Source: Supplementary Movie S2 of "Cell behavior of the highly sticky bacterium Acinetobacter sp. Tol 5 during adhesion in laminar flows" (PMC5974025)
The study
The authors pump suspensions of non-growing Acinetobacter sp. Tol 5 through small glass flow cells at set shear stresses and examine how the cells behave and adhere. Wild-type cells carry the adhesive fibre protein AtaA and autoagglutinate; ΔataA mutants lack it and do not.

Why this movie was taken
To make the liquid flow visible. Unlabelled wild-type cells were mixed with ΔataA cells expressing mCherry (red), which serve as flow tracers, briefly sonicated, and flowed through a square glass tube (1 mm inside) at 7.57 mN/m². Red fluorescence was recorded at 0.2 frames per second, then merged with a bright-field view (grey) of the cell clumps in the same field, taken after the trace; the grey layer may therefore be a still image. Single panel. No clock or scale bar is printed, and flow direction is not marked.

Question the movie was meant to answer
What paths do the red tracer cells take through the field, near to and away from a cell clump?

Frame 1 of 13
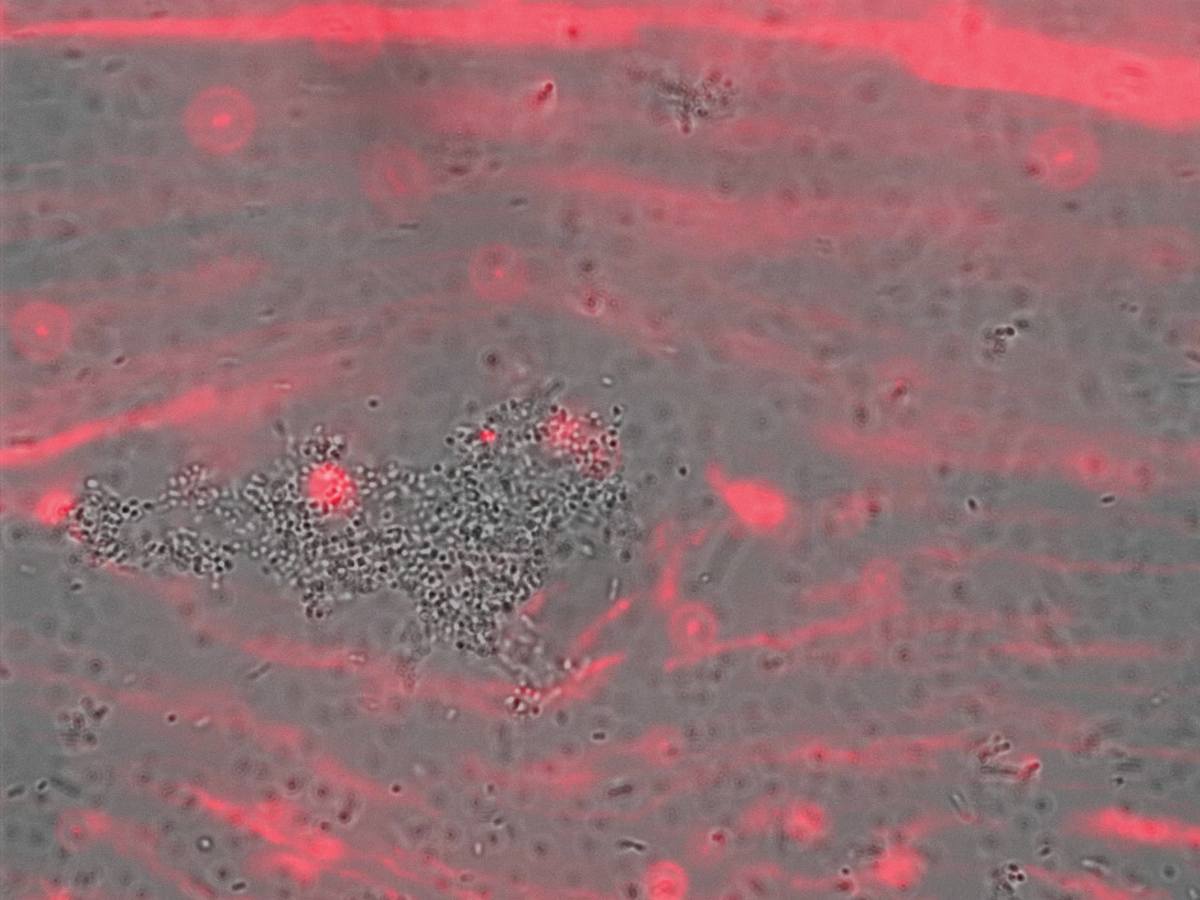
A clump of Acinetobacter sp. Tol 5 sits in slow laminar flow, and the liquid appears to divide around it. Wild-type cells make AtaA, a long trimeric autotransporter fibre that sticks to surfaces and to AtaA on other cells, so they build aggregates like this dense, irregular mass of hundreds of short rods, narrow at one end and broad at the other. The ΔataA cells lack the fibre and so should mostly be carried passively; their mCherry reports the paths of the liquid. At this scale viscosity dominates, so the liquid should bend smoothly around an obstacle and slow near its surface, while cells at different depths travel at different speeds.

Moving tracers smear into streaks during the exposure. Streaks pass on both sides of the clump, spreading from its narrow end and bending inward beyond the broad end, where short, oblique ones suggest slower, deflected flow. One frame cannot show the flow direction. Compact and ringed mCherry signals are probably slow or attached cells, many out of focus; over the clump lie one bright spot, one small spot and a fainter patch within the broad end, and whether any is held by the clump is unresolved. Because bright-field was recorded after the trace, the clump outline may not match its shape at this moment. The following frames test whether tracers skirt, enter or stick to it.

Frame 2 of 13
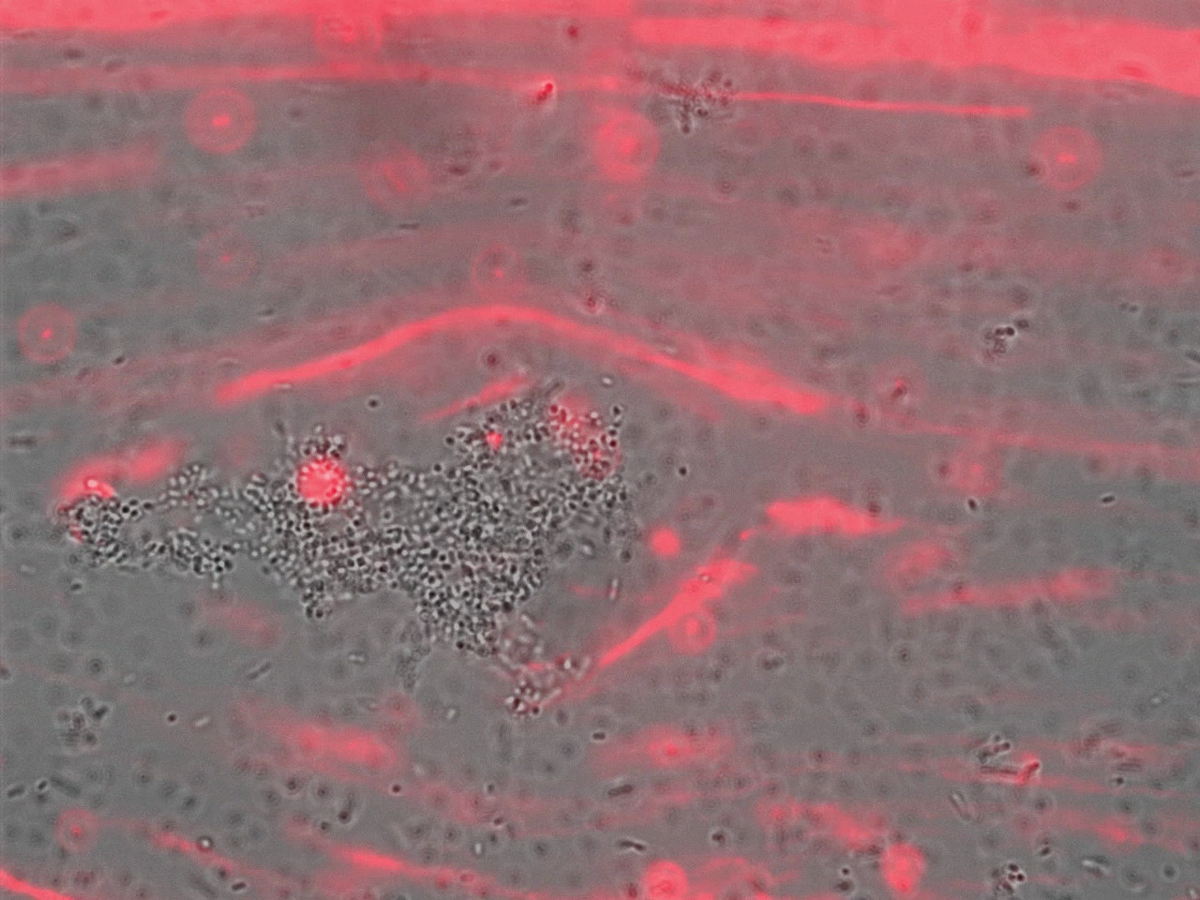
The tracer cells now show which way the liquid runs: from the clump's narrow end toward its broad end. A mCherry streak that ended beside the narrow end in frame 1 appears to continue here as one long arc over the shoulder, bending back inward downstream; a shorter oblique streak behind the lower tip likewise seems to pick up where an earlier one stopped. This is the smooth detour expected when viscosity dominates and liquid must pass around a dense AtaA-bound mass.

Beyond the broad end, the bright tracer that had barely smeared may be the one now leaving a longer streak further downstream, suggesting that cells speed up as they leave the sheltered wake. Even so, that streak is far shorter than the arc outside it.

The fluorescent spots over the clump and several ringed spots nearly keep their positions, so they are probably retained cells, though their depth and means of attachment remain unresolved. Well outside the clump, near a small group of unlabelled stuck cells, a new ringed mCherry cell has appeared as a round spot rather than a streak, so it has apparently just come to rest. Because it lacks AtaA, this would be arrest without a fibre of its own, in a part of the flow the clump does not shelter.

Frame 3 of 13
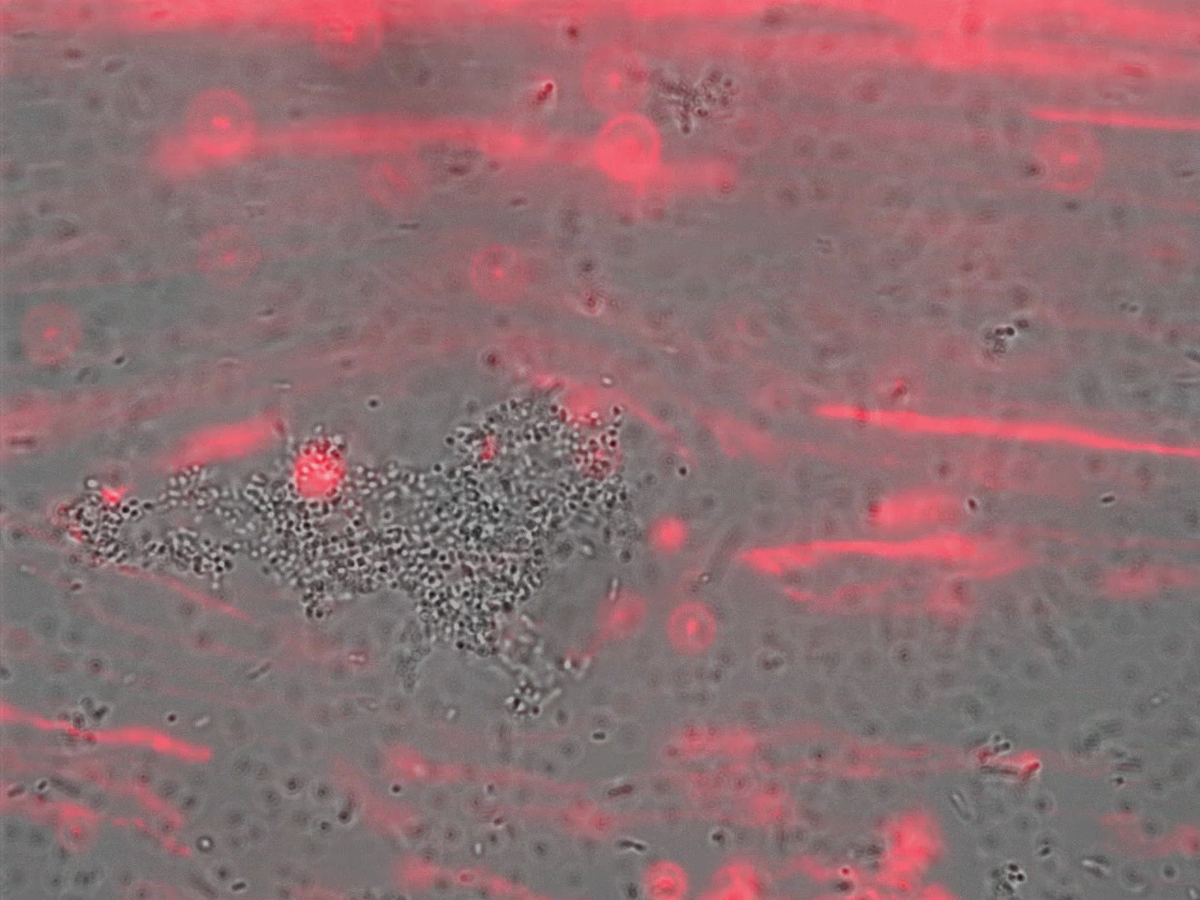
The liquid closes again behind the clump, and the tracer cells straighten into the main stream. The mCherry cell that probably arced over the shoulder picks up where its last streak ended and now runs almost straight downstream out of view. The cell that rose obliquely behind the lower tip likewise appears to turn parallel to the flow, and its longer streak suggests it speeds up as it leaves the sheltered region.

The slow cell beyond the broad end seems to advance only about one short streak length, so frame 2's suggestion that it was accelerating is not supported over this interval. Near the narrow end, another tracer apparently creeps up the clump's flank, far more slowly than the outer arc. Viscous drag from the AtaA-bound mass, or a position near the glass, could explain both.

The bright cell or cells over the clump and several ringed spots still hold position against the flow, strengthening the case for retention but not showing what anchors them.

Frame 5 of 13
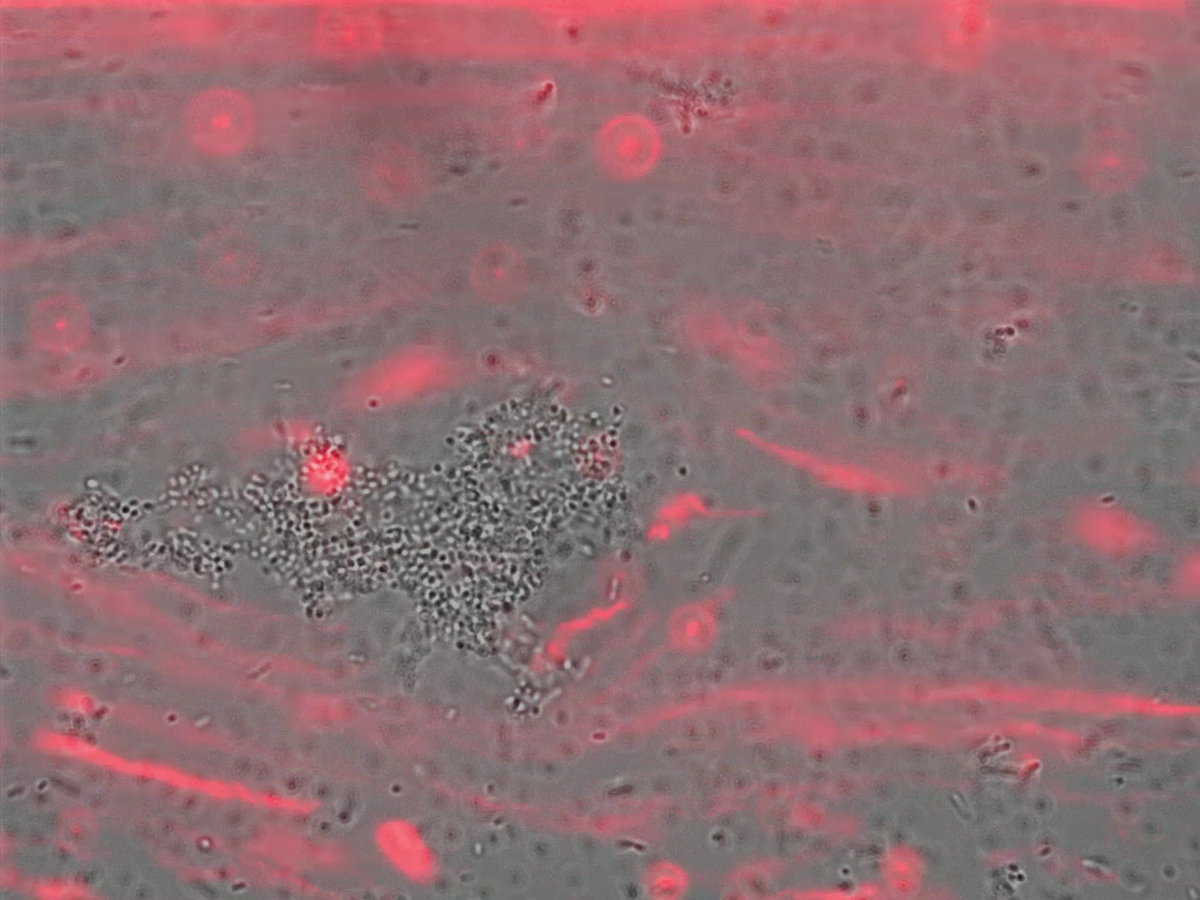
The liquid slows against the clump's flank and almost stops just behind it, yet tracer cells keep slipping around. The cell on the upper flank keeps creeping toward the shoulder at an almost steady pace, never entering the AtaA-bound mass. Close behind the broad end, a small mCherry cell has scarcely moved since frame 2, the clearest sign so far of near-stagnant liquid there. Other tracers turn inward behind the clump: one appears at the lower tip, then rises obliquely along the rear face, while another probably descends from the shoulder to end beside that slow cell. Both fit slow liquid curling into the lee; no closed loop is visible.

Further downstream, the slow mCherry cell advances evenly. Its neighbour's streak shortens, so the acceleration suggested in frame 3 did not last; a drift to slower depths could explain this. A tracer steered outward below the clump likewise appears to slow sharply and blur.

The bright spot on the clump's upper edge stays almost put, but at least one ringed spot shifts downstream and another spot over the clump inches along, so not all the slow cells are firmly held.

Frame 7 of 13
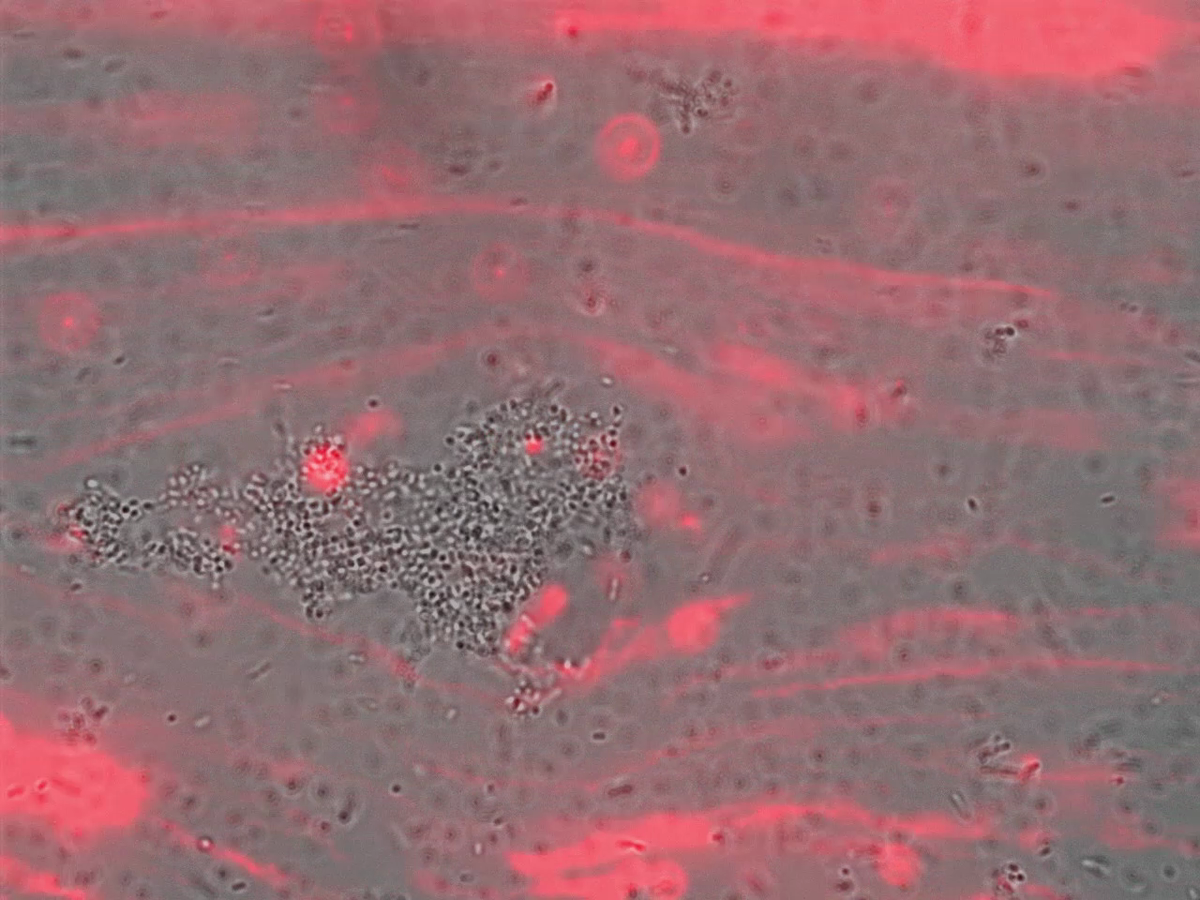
The liquid behind the clump follows a repeatable path, so the slow lee persists. The tracer on the rear face in frame 5 probably carried on rising away from it, while a second slipped under the lower tip and now climbs almost the same route. The blurred signal just behind the upper broad end has barely advanced, consistent with near-stagnant liquid or a held cell; there is still no closed loop.

Speed contrasts sharply with position. One outer mCherry cell sweeps nearly the whole field in a single gentle arch, whereas another creeps past the bright retained spot on the upper flank. Viscous drag from the AtaA-bound mass and the glass probably explains this, though depth differs too.

A tracer appears to cross the sparse neck near the narrow end, possibly over, under or through it. Upstream, a ringed spot that had held its place is now gone, so retention can be temporary. Broad, bright signals passing outside the clump may be out-of-focus clusters carrying mCherry cells.

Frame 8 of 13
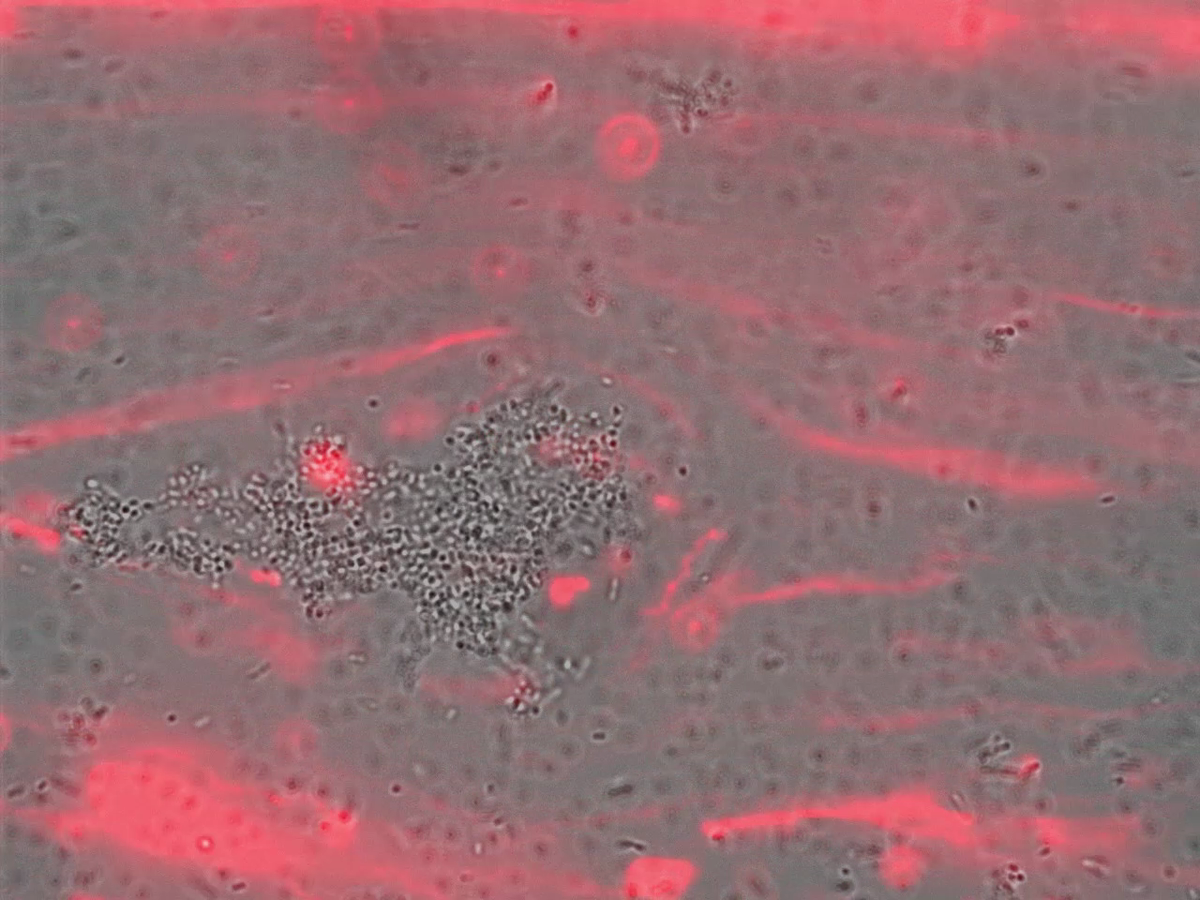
The clump's neck lets liquid leak across it, while its dense body still turns the flow aside. The tracer over the sparse neck in frame 7 has probably emerged on the lower flank as a short, bright streak, so it kept moving while crossing; whether it passed through gaps between AtaA-bound cells or just above or below them, and whether it will get free of the flank, is unresolved. Another mCherry cell nears the narrow tip with a short streak, consistent with liquid slowing where it divides.

In the lee, the tracer hugging the rear face makes only slight progress. Ahead of it, one probably climbs steeply away, while another leaves a much longer streak that turns downstream, suggesting faster liquid as it exits the shelter. No closed loop appears.

Outside, the fast arching cell resumes exactly where its trace ended. The bright cell or cells on the upper flank stay put as their neighbour creeps on and blurs, probably changing depth. The smaller spot within the broad end, which has crept downstream since the start, is now a blur, so its retention looks doubtful.

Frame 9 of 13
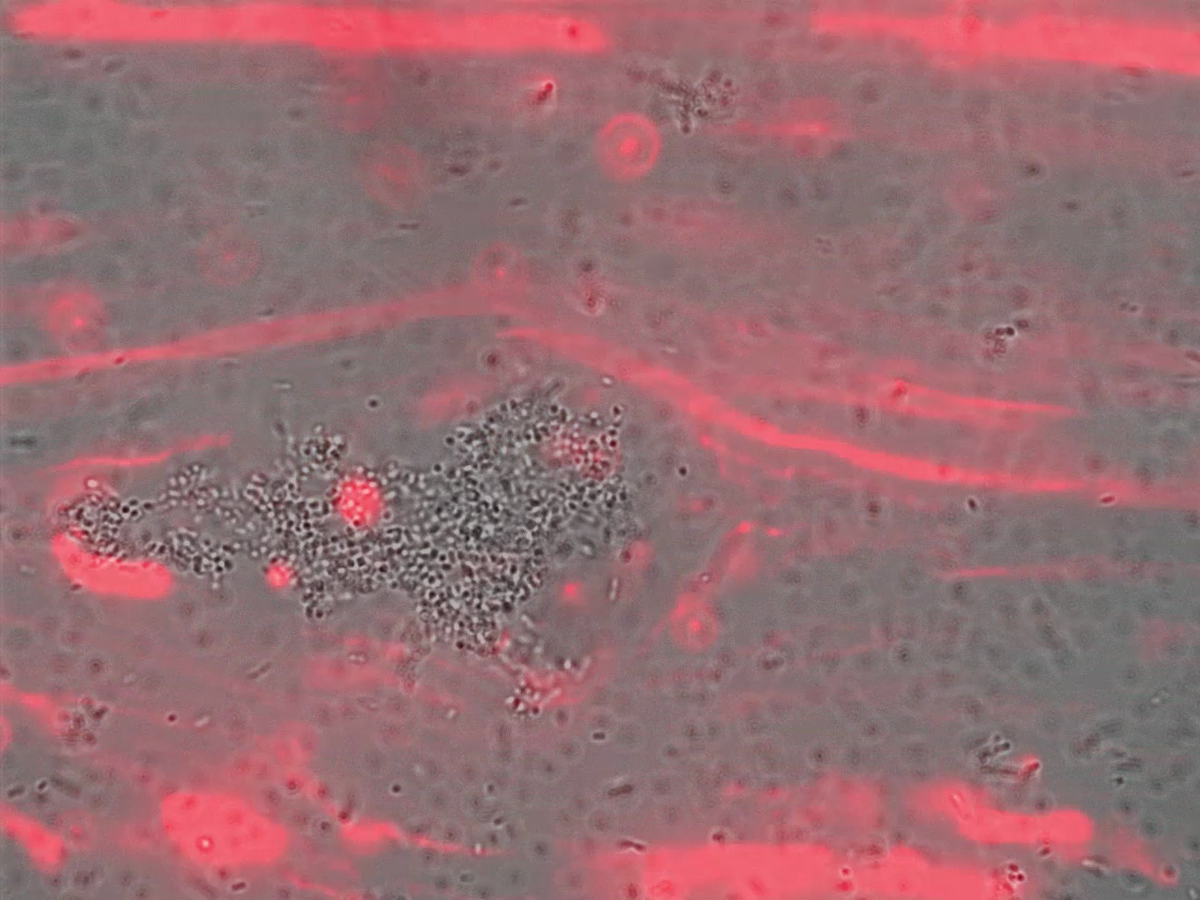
The liquid divides at the clump's narrow tip, and two neighbouring tracers probably take opposite sides. The mCherry cell nearing the tip in frame 8 appears to bend under it as a broad, bright patch, perhaps several cells or an out-of-focus group. The blurred signal beside it probably became the thin streak curving over the upper side. Tiny differences in starting position thus decide each cell's route.

The tracer that crossed the sparse neck has almost stopped in a notch on the lower flank. It may be lodged among AtaA-bound cells or merely in slow liquid. Conversely, the bright cell or cells on the upper flank, nearly fixed for the first eight frames, have shifted inward and downstream by a few cell lengths in one interval, so that hold was not rigid. They may have slipped or rolled, or the clump itself may have deformed, which the bright-field image cannot show.

Outside, a second arching cell, which entered upstream in frame 8 as the earlier one was leaving, resumes where it stopped and sweeps inward beyond the broad end. The rear-face tracer stays almost still but dims, perhaps leaving focus.

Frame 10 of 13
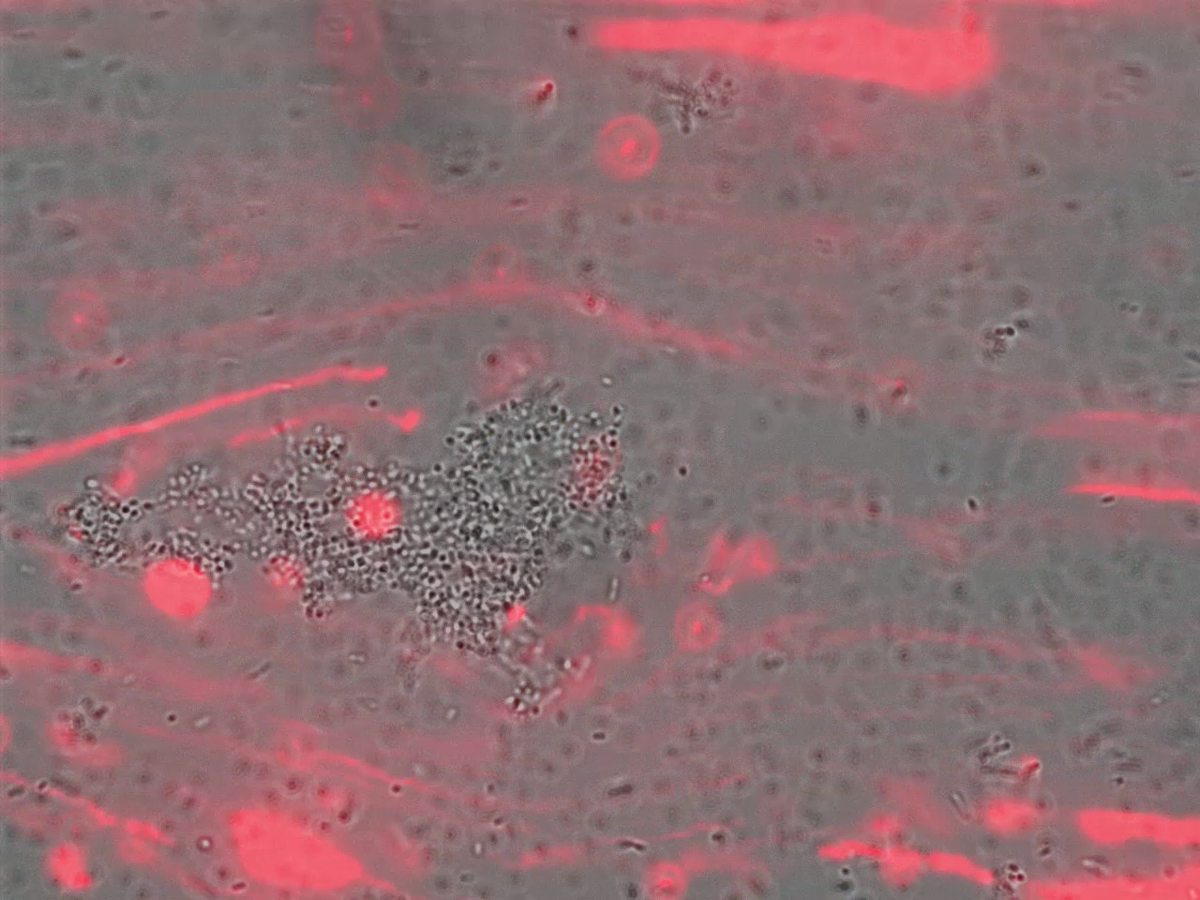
The lower flank of the clump's neck is a slow pocket. The large mCherry patch that bent under the narrow tip has come almost to rest where its last trace ended, drawn up into a compact round spot. It may have simply stalled in slow liquid or brushed the clump; firm AtaA bonding is less likely, because in other work AtaA links cells mainly head to head, and cells lacking that head domain stayed out of AtaA aggregates (PMC12459662). The neighbour that took the upper side continues from its last endpoint to the notch before the shoulder and ends in a bright point, as if slowing there. Just outside it, another tracer covers roughly twice the distance.

The bright cell or cells over the clump have shifted inward and downstream again, so this looks like continued creep rather than one slip.

In the lee, a compact, sharply focused mCherry spot has newly appeared against the rear of the lower lobe, so slow liquid there has brought a tracer up to the clump. A hooked trace behind the lower tip shows liquid turning sharply, still without a closed loop. Downstream, the second arching cell resumes where its trace ended and leaves the field.

